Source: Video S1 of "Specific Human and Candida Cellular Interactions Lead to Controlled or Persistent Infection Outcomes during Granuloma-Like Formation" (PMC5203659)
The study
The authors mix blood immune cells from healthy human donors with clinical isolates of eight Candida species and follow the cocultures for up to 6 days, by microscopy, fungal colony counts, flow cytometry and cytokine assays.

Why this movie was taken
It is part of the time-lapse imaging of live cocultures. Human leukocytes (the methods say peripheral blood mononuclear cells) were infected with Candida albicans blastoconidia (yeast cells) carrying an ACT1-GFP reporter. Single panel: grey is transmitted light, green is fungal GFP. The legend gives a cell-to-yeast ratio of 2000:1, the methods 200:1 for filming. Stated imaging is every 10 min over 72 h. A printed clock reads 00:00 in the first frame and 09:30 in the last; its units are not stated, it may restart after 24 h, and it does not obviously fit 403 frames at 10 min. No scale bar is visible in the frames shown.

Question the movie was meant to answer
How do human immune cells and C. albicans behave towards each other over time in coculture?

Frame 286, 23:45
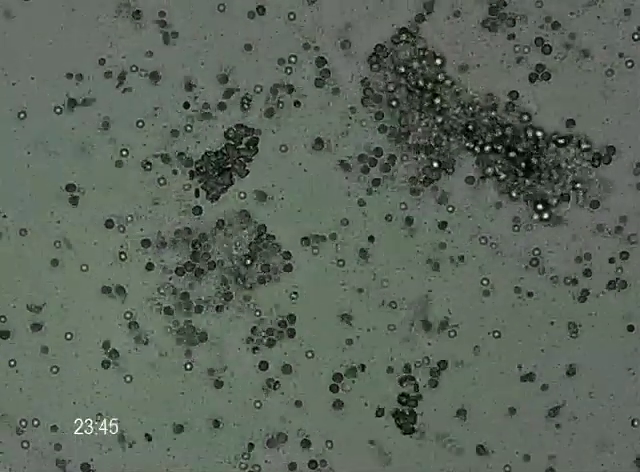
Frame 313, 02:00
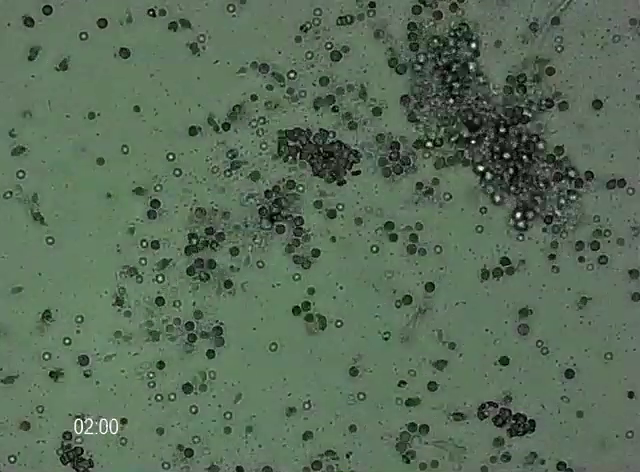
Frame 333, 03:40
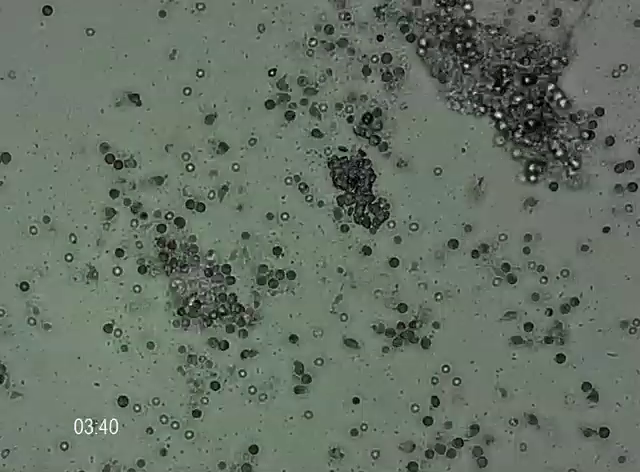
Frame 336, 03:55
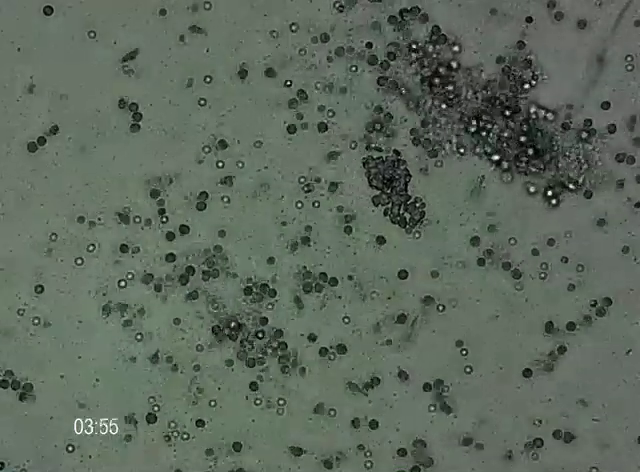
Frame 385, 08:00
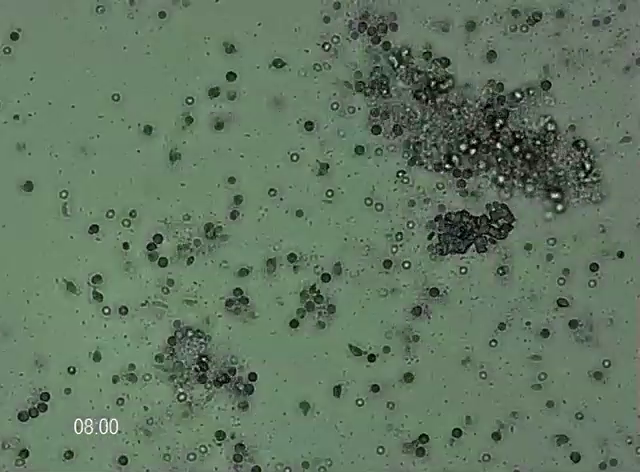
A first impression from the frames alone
Possible late return of fungal GFP inside the coat, hours after the last accepted signal. My notes place the last clear GFP at 10:00. In the close-ups, one local patch among bright-centred cells in the anchored body looks more GFP-tinted than its surroundings at 22:55, 23:45, 23:55 and probably 00:50, keeping roughly the same place in the coat. A small elongated, bright, GFP-tinted body also sits at the coat edge at 05:40. The patch recurs at one biological location, which argues somewhat against random compression colour. If real, reporter-holding Candida persists under the coat for most of the recording, so earlier loss was concealment or reduced expression rather than clearance. The signal is weak and the background is itself tinted, so this is a candidate only. Known: GFP is stable and can outlast expression, so even a real signal would not prove viability.

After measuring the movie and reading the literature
Late green tint is probably colour error, not fungus
A faint tint does recur at one place in the immune-cell coat late in the film, but it is yellowish and far weaker than the early fungal green, so it is probably a colour error; in the one other film, fungal green did vanish for hours and return.

The question is whether Candida buried under leukocytes becomes visible again late in this film. The decisive data, raw fluorescence and a focus series, are not available, so what follows is a judgement from compressed colour.

Early on, the fungus is easy to recognise: it is 14-18 levels greener than its surroundings in the strong frames, and holds the strongest local green in all of frames 1-30. From frame 100 the coat is the greenest region no more often than chance would give, apart from a modest 32-40% in frames 301-360.

The reader did see something. A tint lies at nearly one position in 7 of 7 frames between 276 and 299. It does not look like the reporter. It is only 3.0-4.6 levels, and as yellow as it is green in all 7 frames, a ratio not reached in any of the 12 early frames in which the coat stood out. In none of the 7 does it exceed the 90th percentile of other coat windows, and the blotch runs into empty background. One measurement goes the other way: no other coat position stays as green through all 7 frames, and only 1.5% of the whole field does. Copied chroma can make a tint persist, but does not fully explain this. I put a colour artefact at about 80% and weak real GFP at about 15%. The body at 05:40 is real; its green is high for frames 355-357 and ordinary in the other 4 of 7 frames measured.

In the 1 other film, GFP fades to almost nothing at about 13-23 h, then returns at 2 main foci from about 23.5 h and 37 h, with a signal of 43-67 against 0-5 elsewhere. Survival with regrowth is the likelier cause but is untested; the foci partly dip together, so focus or lamp changes contribute. At one focus a filament is visible before green spreads unevenly along it.

Persistence and escape are known. The source reports rising counts, with 3 of 4 C. albicans isolates dipping at day 2 and all 4 high by day 6, and filaments leaving the masses. The nearest earlier paper, PMC3387014, already attributes low fluorescence to yeasts inside granulomas and counts hyphal escape. What may be left is the site-by-site loss-and-return time course, seen in 1 film. Raw fluorescence of that film, with focus series, is the next step.

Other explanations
1. Weak real GFP from Candida under the coat in the main movie (about 15%). For: persistence at one place, return of GFP in the 1 other movie, live C. albicans in colony counts on days 2-6. Against: hue in 7 of 7 frames and single-frame rank.
2. Autofluorescence or refraction colour of particular leukocytes (about 5% as sole cause). For: bright-centred cells at the patch, and a fixed object would explain persistence. Against: refractile cells are not green on average (-2.1 to +0.2), and the blotch covers empty background.
3. The 05:40 body, considered separately: a GFP-bearing fungal cell, about 15%. For: 91st-98th percentile in frames 355-357. Against: 65th-86th in the other 4 of 7 frames. Leukocyte, debris or unlabelled fungal cell remain possible.
Companion return: survival with regrowth or renewed expression about 65%; GFP present throughout but buried, out of focus or below the display threshold about 35%. The two foci dip together near 42-45 h (detrended correlation 0.46), which goes against a purely biological trace. The first return (23.5 h) precedes the display-tint change of 30-40 h; the second falls within it.

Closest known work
Nearest: PMC3387014 (opened, passages; same group, 2012). Same ACT1-GFP reporter and 72 h filming; says fluorescence was low once granulomas formed, 'suggesting that the yeasts were distributed within the granulomas', and counts hyphal escape from a minority (1.7 against 8 intact structures per well). It already gives the idea of concealment and later escape. Left as new: only the time course at single sites in the companion movie, in which GFP disappears and then returns (2 main foci, 1 movie), with a filament visible before it is green at 1 focus.
PMC5203659 (source; opened): same system; persistence, regrowth in counts and filaments leaving masses; no such time course in the passages read.
PMC7184738 (opened, passages): neutrophil swarms hold C. albicans, surviving hyphae escape after nearly 11 h on average; neutrophils only, printed yeast clusters.
PMC12256248 (opened, passages): swarming restricts pregrown hyphae; escaped hyphae may show poorly in fluorescence.
PMC3528649, PMC11482207: abstract openings only.

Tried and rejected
Field-wide green maxima in the main movie follow background tint spikes; replaced by local contrast. A claim that the patch is ordinary in every respect was dropped after the persistence test. The coat was not registered by texture; the patch was followed by hand and refined within 16 px, and the persistence test used fixed positions. Display gain as the cause of the companion's first return was rejected because the return precedes it; it is not rejected for the second focus. Whole-frame sharpness does not explain the second focus (correlation -0.21), but local focus was not tested. Searches returned no report of GFP relighting in a contained Candida hypha among the titles and abstracts shown.

